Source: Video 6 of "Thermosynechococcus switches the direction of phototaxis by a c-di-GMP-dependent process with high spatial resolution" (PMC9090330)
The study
The authors film single cells of the thermophilic cyanobacterium Thermosynechococcus vulcanus on glass on a heated microscope stage, shine light of chosen colours from one side, and test how colour, photoreceptors, the second messenger c-di-GMP and type IV pili affect movement.

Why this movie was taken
It belongs to the basic description of wild-type cells, in which side light is switched on and off repeatedly. Here green and blue LEDs together shine from the right side of the frame, applied with 4-min intervals; the exact on and off times are not printed, but in companion movies the light comes on at time 0. Single panel, wild type, 45°C, 10× objective. There is no fluorescent marker: cells are seen by dim near-infrared light (about 850 nm), and a filter blocks the side light from the camera, so its switching may not show. The clock appears to be min:s, from -01:00 to 13:55. Field 750 × 563 µm.

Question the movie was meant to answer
Do the cells' movement and arrangement change when the side light goes on and off, in which direction, and how soon?

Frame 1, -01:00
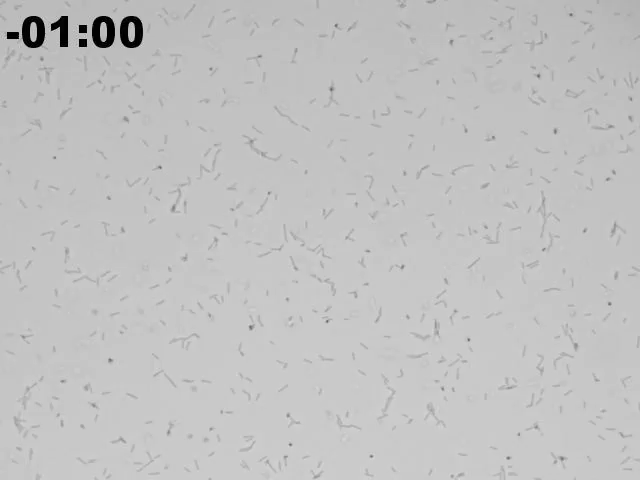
These rod-shaped cyanobacteria live by photosynthesis and crawl over surfaces with type IV pili, thin filaments that extend, stick to the glass and retract to pull the cell along. In this species and its relatives, pili sit at the cell poles, and cells sense light with cyanobacteriochromes, photoreceptors tuned to particular colours. Some of these make or degrade c-di-GMP, and in related work blue light raises this messenger while green light lowers it, shifting cells between sticking and moving. Reaching or leaving a light source also requires sensing its direction, perhaps because each cell focuses light onto its far side, as shown in the round cyanobacterium Synechocystis. Combined green and blue side light will test whether the cells bias their pilus activity along the light axis, which way, and how fast they start and stop.

One minute before the presumed onset, the population shows no directional order: single rods lie flat at all angles across the field, some joined end to end or in small loose groups, probably after division or chance contact. The few compact, darker spots may be rods standing on one pole. The near-infrared viewing light should barely drive their photoreceptors. One frame cannot show whether they are already crawling.

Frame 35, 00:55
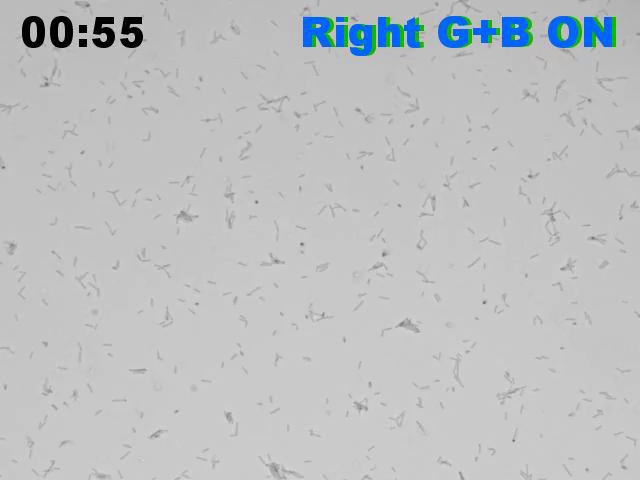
The cells were already crawling before the light came on: isolated rods move at roughly 0.8 µm/s in the dark with no shared direction, so their pili were probably already pulling. Green and blue light comes on at 00:00, and the first response is gathering, not retreat. Within 30 seconds the number of separate cells and groups falls by more than a quarter, from about 440 to 315, as neighbouring rods draw into clusters; some come apart again by 00:55. Loose groups existed earlier, but so sudden a drop across the field points to light rather than chance collisions. In companion movies, green light alone also starts such gathering, so stickiness from a blue-driven rise in c-di-GMP cannot be the whole cause. Pili probably also pull more on neighbours.

The compact dark spots nearly vanish within 10 seconds of light, from about 26 to 3 or 4, then recover to about 16 by 00:55. Upright cells probably lie flat briefly, then some stand up again.

Direction comes last: from about 00:40 most clusters shift away from the lamp, averaging roughly 0.5 µm/s, and about 60% of the moving isolated rods now head that way, against half before. Rods still point every way, so cells need not align with the light to respond to it.

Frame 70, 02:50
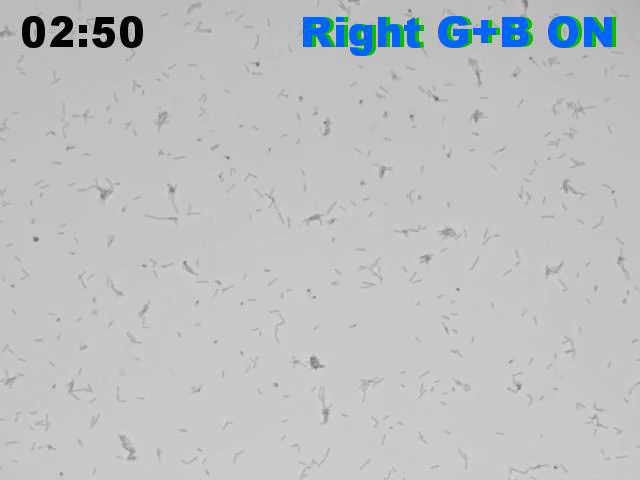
The population is now moving away from the lamp: negative phototaxis. Most clumps that can be followed travel roughly 60 to 130 µm toward the shaded side between 00:55 and 02:50, the fastest at over 1 µm/s. Full pace is reached by about 01:10, so the bias was set within about the first minute of light. Flow or stage drift is unlikely to explain this, because at least one isolated rod stays in place throughout and the clumps stray sideways differently.

Single cells share the bias, more loosely: about 62% of the moving isolated rods head away from the lamp. Steering therefore does not require a clump, though cells in clumps hold the direction more consistently.

One fan-shaped group draws into a dense clump by 01:55 and keeps travelling, so adhesion between cells does not stop pilus traction. The cells probably retract more pili on their shaded side. Blue light is what selects this direction: in companion movies green light alone sends the cells toward the lamp, and blue alone gives no shared direction. Blue may act by raising c-di-GMP, which is not measured here.

Rods still lie at all angles, so travel does not require the whole population to align. Compact dark spots are again almost as common as before the light, so the flattening at onset was only brief.

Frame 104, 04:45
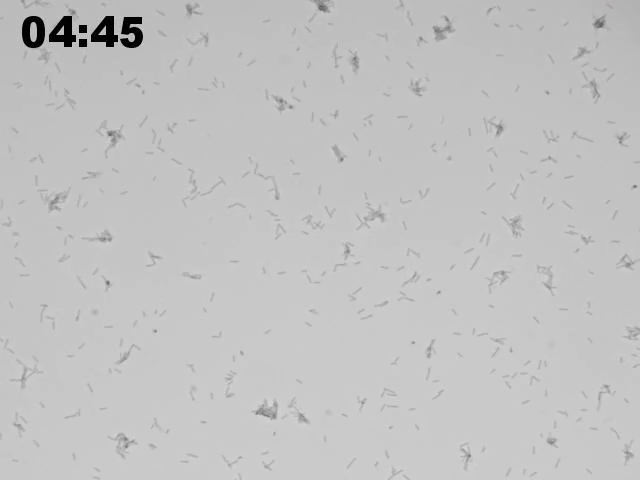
The cells lose their shared direction within about 10 to 15 seconds of the light going off at 04:00, so the bias on their pili needs continuous light and leaves little memory. Clumps were still moving away from the lamp at roughly 0.5 to 1.5 µm/s up to the switch. Between 04:25 and 04:45 most make almost no net progress away from it. This on-off dependence also argues against flow.

The cells also slow down, rather than merely losing aim: isolated rods drop from about 0.8 to 0.3 µm/s between 04:05 and 04:20 and stay slow to 04:45, and more than half barely move between frames. In a companion movie green light alone gives the same slowing at switch-off, so it is not specific to blue light; probably fewer pili are extended or retracted when the signal stops.

Stopping is not paralysis: rods within and around clumps keep rearranging. Several clumps that were compact at 04:05 are splayed and looser by 04:45. Perhaps cells now tug outward against one another, or adhesion weakens as a blue-light rise in c-di-GMP fades; the movie cannot separate these. Clumps have not dispersed, so cell contacts outlast the directional signal. Compact dark spots fall to about a quarter of their number under light, probably because upright rods have lain down.

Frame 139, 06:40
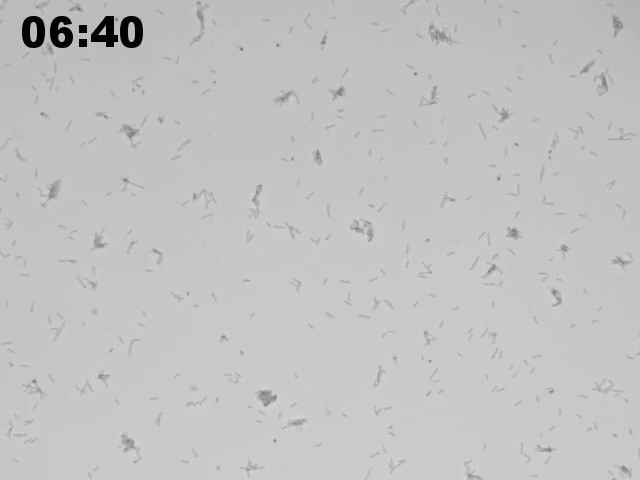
With the side light still off, the cells regain speed but stay undirected. Isolated rods speed up from about 0.3 to 0.6 µm/s by about 05:30, with no shared direction, so the slowing after switch-off was temporary and pilus activity recovers without light. A companion green-light movie shows the same recovery in darkness.

Over nearly two minutes the clumps shift by no more than about 50 µm, some toward the lamp, some away and some sideways. One small clump goes roughly 25 µm away from the lamp by 06:00, then partly returns. Under light, clumps covered about 100 µm in a similar time, all one way. The pili therefore probably retract again, but without a preferred side.

Undirected crawling still builds groups: near the middle of the field, a small clump creeps up to a looser neighbour, appears to join it by 06:00, and the pair draws into one compact mass by 06:40. Other splayed clumps also tighten. Tightening in darkness means that fading adhesion cannot be the whole story of the earlier loosening; shifting pulls between attached cells probably contribute.

Compact dark spots come and go but stay well below their number under light, so if they are upright rods, only a few cells tip up in darkness at this stage.

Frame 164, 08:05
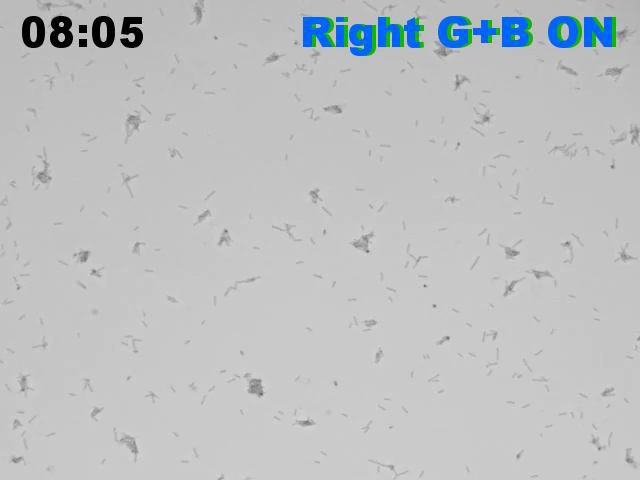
The cells spend the last minute of darkness crawling without a shared direction, and by 08:05 the green and blue light has been back for only about five seconds, too briefly to show a common bias. In the dark, one clump drifts about 35 µm away from the lamp, then turns and moves back toward it, still heading that way at 08:05. A few others have shifted 10 to 20 µm toward the shaded side since 07:50, but similar steps occur in darkness, and other clumps barely move. The cells probably have not yet turned the new signal into biased pilus retraction.

A loose chain of rods draws into a compact body between 06:40 and 07:05, then opens again by about 07:35, all without side light. Shifting pilus pulls between attached cells are thus probably enough to tighten and splay a group, although light may add its own effect. Some small groups stay anchored while clumps wander, so drift is not carrying everything along.

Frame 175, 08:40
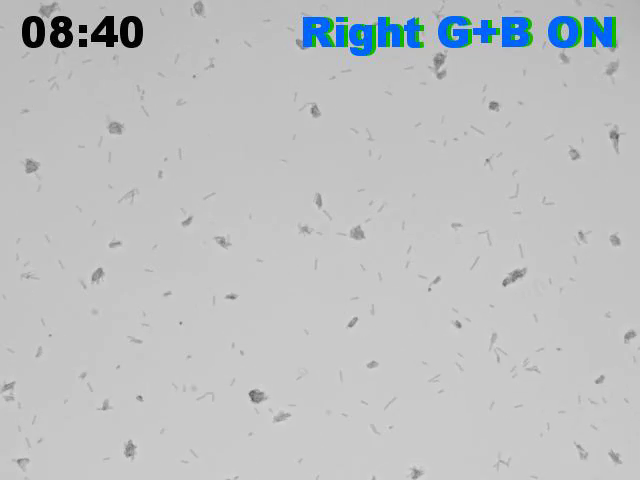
Within about half a minute of the light's return, the cells tighten their groups across much of the field, then begin to move away from the lamp. Most splayed clumps draw in their protruding rods and become dense by 08:35 to 08:40, while neighbouring groups near the shared gap toward the lamp side join by 08:20 to 08:25 and contract into one thick band. The number of separate cells and groups falls by about a quarter in 40 seconds, so nearby rods are gathered in, as at the first onset.

Until about 08:25 the clumps show no shared direction; from about 08:30 most move toward the shaded side, averaging close to 0.9 µm/s by 08:40. The cells probably need tens of seconds to convert the signal into biased pilus retraction. Agreement is still incomplete: one clump tightens while shifting about 10 µm toward the lamp, and others hardly move.

The repeat makes a direct light effect on gathering likely. In a companion movie, green light alone also gathers rods sharply at each onset, but the groups stay small and mostly come apart in darkness. The first pull-in therefore does not need blue light, and probably reflects pili pulling on neighbours; blue may help cells stay together by raising c-di-GMP, which is not measured here.

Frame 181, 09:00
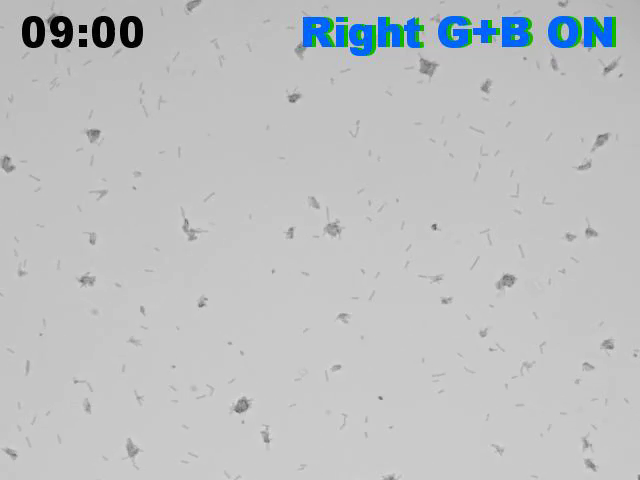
About a minute into the second light period, the cells again share one direction: away from the lamp. At least six clumps, spread from the middle of the field to its shaded side, each move roughly 20 to 35 µm that way in 20 seconds, or 1 to 1.7 µm/s, so the response is repeatable. Many isolated rods stay in place, ruling out stage drift. A few clumps lag: the thick band rounds up but advances only about 10 µm, and one clump far toward the shaded side makes no headway, perhaps because opposing pulls or firm adhesion hold it.

Unequal speeds also build groups: one clump catches up with a slower neighbour by 08:55, and they remain joined as a splayed mass. Several travelling clumps bristle with rods again by 09:00, so full tightness is not needed for travel, but most clumps remain more compact than they were in the dark. Probably enough cells retract pili on their shaded side to tow the whole group, even while others tug sideways.

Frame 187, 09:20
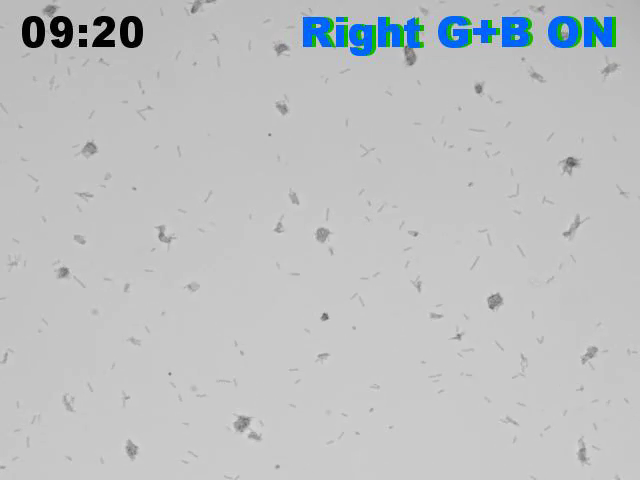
The cells keep up negative phototaxis in the second light period, and the bias now also makes groups fuse. At least eight clumps gain roughly 10 to 35 µm toward the shaded side in 20 seconds. Nearer the lamp, one clump advances at almost 2 µm/s and reaches a slower neighbour by 09:10; they continue together as one mass. A second pair touches by 09:15, then makes little headway, perhaps because the joined cells pull against each other.

Control is not perfect: one large clump moves about 20 µm sideways with no net retreat, and several others veer, so pili probably bias travel without steering it precisely.

Many isolated rods stay put, but one near the lamp lies along the light axis, shifts about 15 µm away between 09:05 and 09:10, then becomes a compact spot by 09:15. This supports my reading of small single spots as upright rods, and shows that posture can change within five seconds in light. Larger dark spots are tight clumps: one splayed group contracts into such a body while still travelling.

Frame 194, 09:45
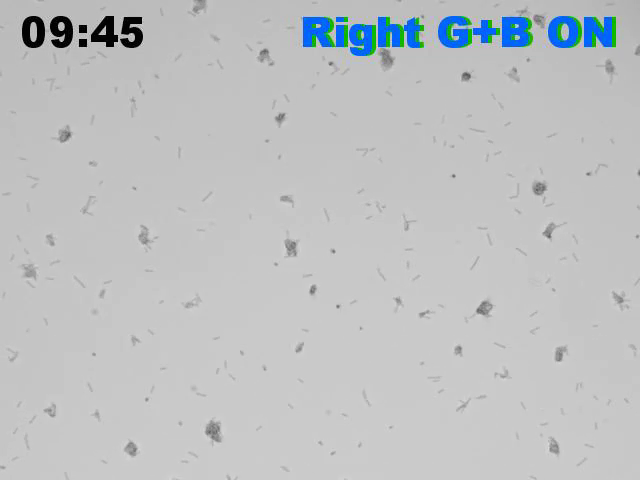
Negative phototaxis continues at a steady pace about two minutes into this light period. At least nine clumps retreat roughly 25 to 40 µm from the lamp in 25 seconds, or 1 to 1.6 µm/s, about the same as in the first period. With no sign of slowing, the cells do not seem to adapt to the light on this timescale.

Unequal speeds keep building groups. Near the middle of the field, a clump overtakes its splayed neighbour on the shaded side and joins it by 09:35; the combined mass keeps travelling and tightens by 09:45. A large clump and the smaller one trailing it also draw into one dense body while advancing about 33 µm, so joining need not stall traction.

Steering is still loose. One small dense clump moves about 30 µm sideways but only 14 µm away, and another far toward the shaded side stays put. Probably many cells share the bias while uneven attachments and pulls within each clump deflect or cancel the net force.

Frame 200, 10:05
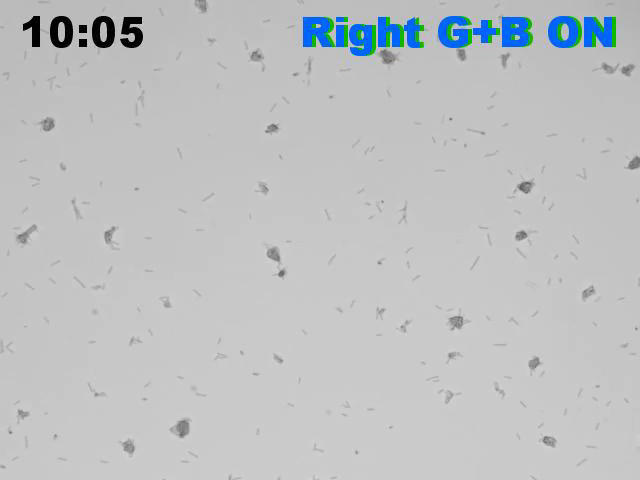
The cells hold their negative phototaxis more than two minutes into this light period. At least eight clumps gain about 20 to 40 µm toward the shaded side in 20 seconds, and others enter the field from the lamp side, so the response extends beyond this view.

What is probably a single cell retreats outside any clump: upright at 09:45, flat by 09:50, a spot again at 10:00 and flat by 10:05, ending about 16 µm farther from the lamp. Its polar pili can thus probably reposition it as it tips and lies down. Other isolated rods that move also head away from the lamp more often than toward it, about 60% of the time across this light period so far, so lone cells still carry the bias. Many others stay put, perhaps firmly stuck or less responsive, while a clump needs only some active cells to move.

Groups keep fusing: at the far shaded side two join by 10:00, one having moved largely sideways, and near the middle a fast small clump reaches a larger one by 10:05. A few clumps barely advance, one briefly retreating before drifting back, so opposing pulls persist under steady light.

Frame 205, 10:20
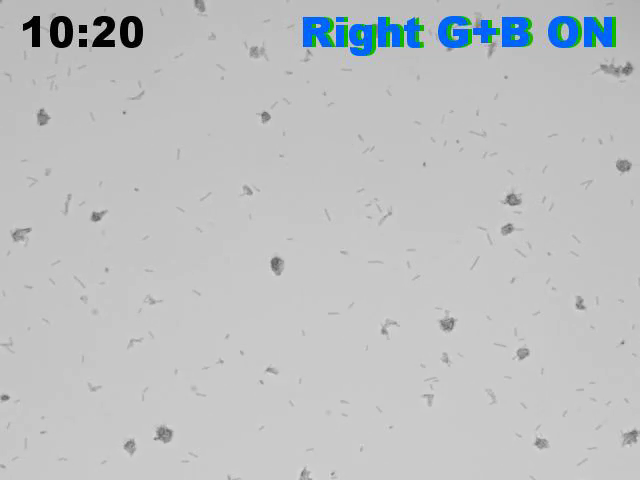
The cells keep retreating from the lamp about two and a half minutes into this light period. At least eight clumps gain roughly 12 to 21 µm toward the shaded side in 15 seconds, or 0.8 to 1.4 µm/s, and another large clump enters from the lamp side. Speeds are slightly lower than before but within earlier variation, so the cells still show no clear adaptation.

Fusion now shows its mechanical cost. The two clumps near the middle join by 10:10 into an elongated body that holds position, then rounds into one dense mass by 10:20 while shifting about 10 µm back toward the lamp. Probably attached cells pull inward on one another during rounding, briefly outweighing the shared bias. Two clumps nearest the lamp also join, but remain a stretched chain.

A splayed clump on the shaded side condenses while moving about 14 µm away and 25 µm sideways, so tightening need not stop travel. Many isolated rods still stay put.

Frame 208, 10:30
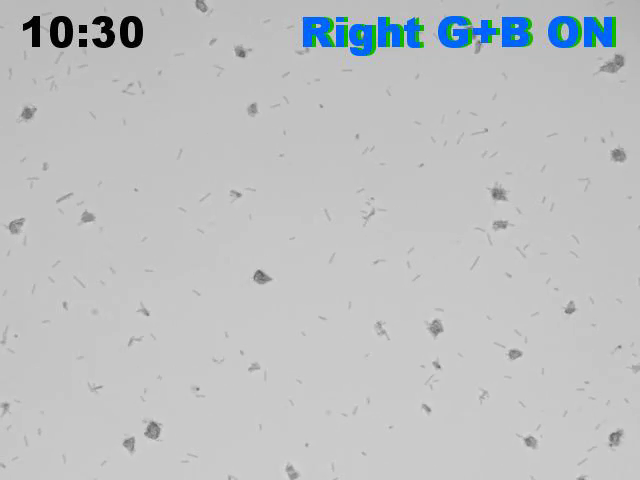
The cells still retreat from the lamp nearly three minutes into this light period, and the newly fused mass near the middle regains traction. After its brief shift toward the lamp during rounding, it moves about 19 µm away and 13 µm sideways in ten seconds, with a tapered tail trailing on the lamp side. Fusion therefore costs it only a short delay; probably its cells' pulls toward the shaded side dominate again.

At least ten other clumps gain roughly 10 to 18 µm, or 1 to 1.8 µm/s, so the lower speeds seen at 10:20 were not the start of adaptation. The stretched chain nearest the lamp contracts mainly by drawing in its lamp-side end while its leading end holds, as if those cells are pulled toward their neighbours.

What looks like one upright cell lies down by 10:25 without retreating, so tipping over need not produce directed travel. Many isolated rods also stay put.

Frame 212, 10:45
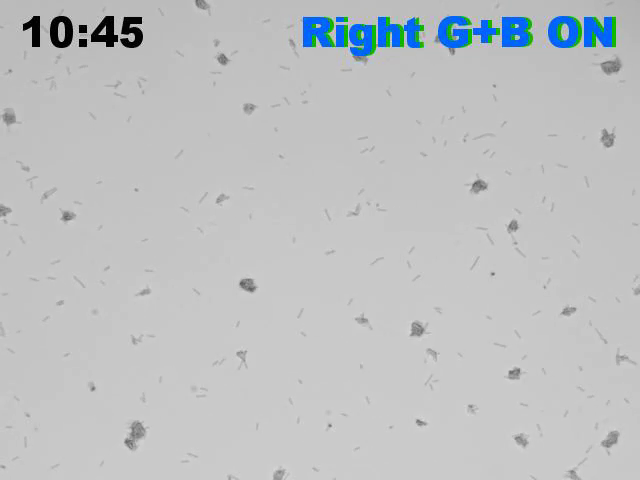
The cells keep up negative phototaxis about three minutes into this light period, while individual clumps still override the bias. At least eight retreat roughly 14 to 23 µm from the lamp in 15 seconds, or 1 to 1.5 µm/s, so there is still no clear adaptation.

One clump instead moves about 15 µm toward the lamp. It does so fastest in the first five seconds, as it contracts from an elongated shape, then keeps creeping with rods beside it. Probably rods on its lamp side had gripped the glass or neighbouring cells and reeled it in. Another goes more than 20 µm sideways with no retreat. At the shaded side, a large clump reaches a nearly stationary neighbour and touches it by 10:40, while the stretched chain nearest the lamp becomes compact without advancing.

A flat isolated rod holds still until 10:40; by 10:45 what is probably the same cell is an upright spot about 18 µm farther from the lamp. Isolated rods can thus apparently switch abruptly from resting to travelling, so those staying put need not be unresponsive.

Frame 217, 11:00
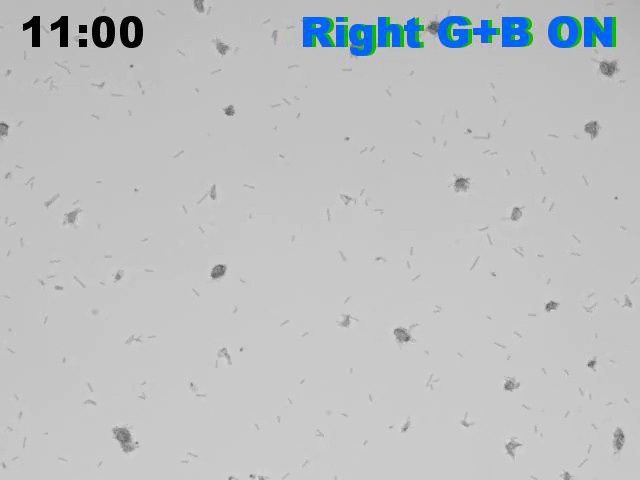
The cells sustain negative phototaxis more than three minutes into this light period, with no sign of adaptation. At least eight groups retreat roughly 14 to 36 µm from the lamp in 15 seconds. A dense clump near the middle reaches about 2.3 µm/s, slightly faster than any I noted before. Near the lamp, cells in a splayed group draw together by 10:50 and keep moving, gaining about 36 µm overall. Probably their opposing attachments release, leaving the biased pilus pulls less resisted.

The large shaded-side pair merges into one elongated mass while advancing about 15 µm, so this fusion does not stall it. Other clumps still escape the shared bias: one moves about 15 µm sideways, another spreads its rods without retreating, and one near the lamp slides back about 10 µm after 10:55.

What is probably a single upright cell lies down by 10:55, then shortens toward a spot again by 11:00 almost in place. Posture changes and net travel are therefore separable, even under steady light.

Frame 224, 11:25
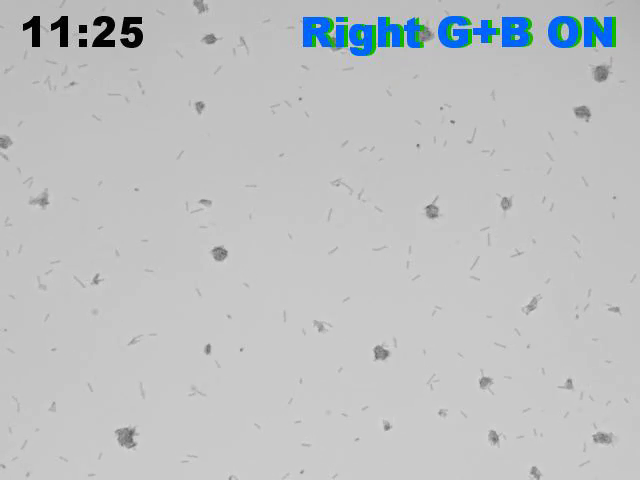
The cells keep their negative phototaxis about three and a half minutes into this light period, still without clear adaptation. At least ten clumps retreat roughly 20 to 37 µm from the lamp in 25 seconds, or 0.8 to 1.5 µm/s, while many isolated rods hold their places.

The newly merged mass on the shaded side now rounds up and makes no net retreat. Although its fusion did not stall it at first, consolidation apparently does, probably because attached cells spend their pulls on one another. Another dense clump, the one built by the earlier fusion near the middle, moves about 20 µm sideways with no retreat.

Conversely, a compact clump nearer the lamp splays into an elongated group by 11:20 yet gains about 24 µm. Light therefore does not hold every clump tight, although most stay compact, so adhesion alone cannot set a clump's shape.

Clumps may also lose members: a rod on one clump's lamp side appears as an upright spot by 11:05, then lies flat just behind the retreating clump by 11:25, probably having let go.

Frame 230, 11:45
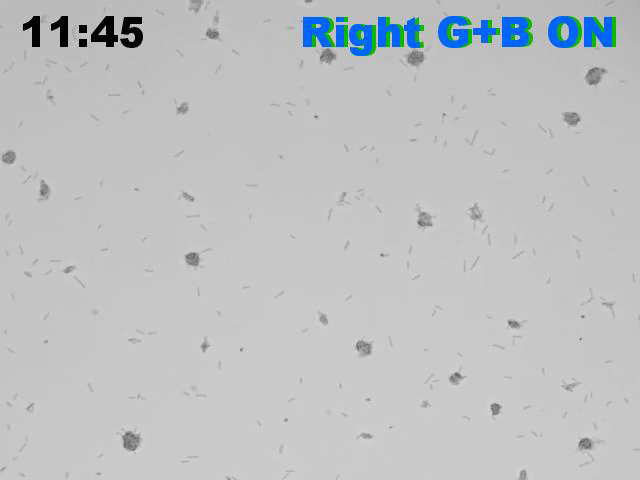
The cells sustain negative phototaxis nearly four minutes into this light period. At least ten clumps retreat about 20 to 35 µm from the lamp in 20 seconds, or 1 to 1.8 µm/s, so adaptation still has not set in. One of the fastest is a large round clump on the shaded side, the same one that had just moved about 20 µm sideways with no retreat. Its stall was brief, so probably its opposing attachments released and the shared bias took over again.

The mass merged before 11:00 does not recover in this way. It is the largest body in the field, and it makes no retreat and creeps about 5 µm toward the lamp. Consolidation can thus hold a clump for well over half a minute, probably because attachments or opposing pilus pulls cancel the net force. Several other far-shaded-side clumps also make no retreat.

Local pulls defeat the bias elsewhere too: one clump slides about 33 µm sideways while drifting some 12 µm toward the lamp, then recovers most of that in the last five seconds.

A single cell beside a long rod appears flat at 11:35, upright at 11:40 and flat at 11:45, almost in place. Its pili may be pivoting it without producing net travel.

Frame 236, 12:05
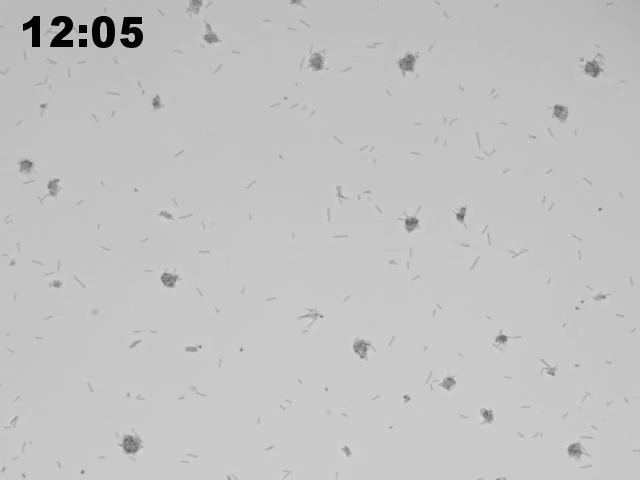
The cells begin losing their shared direction within seconds of the light going off, between 11:55 and 12:00, so removing the signal seems to act faster than the tens of seconds they took to respond at onset. Four clumps on the lamp side retreat about 8 to 17 µm between 11:45 and 11:55, then make almost no further retreat by 12:05. A dense clump nearer the shaded side stops retreating by 12:00 but keeps sliding sideways, so its pili probably still pull.

Isolated rods also slow, from about 0.45 to 0.3 µm/s around 12:00 to 12:05. As after the first switch-off, darkness probably lowers pilus activity as well as removing its preferred side.

The loss is not simultaneous. Several clumps, including a neighbouring pair near the middle, retreat another 5 µm or so after 12:00. Residual signalling or pili already attached could carry them, but undirected crawling could too.

Two far-shaded-side clumps shift 10 to 20 µm toward the lamp; one was already moving that way in light, so this is not a reversal triggered by darkness. A small compact clump opens into spread rods by 12:05, again showing outward tugging, but splaying also occurred in light.

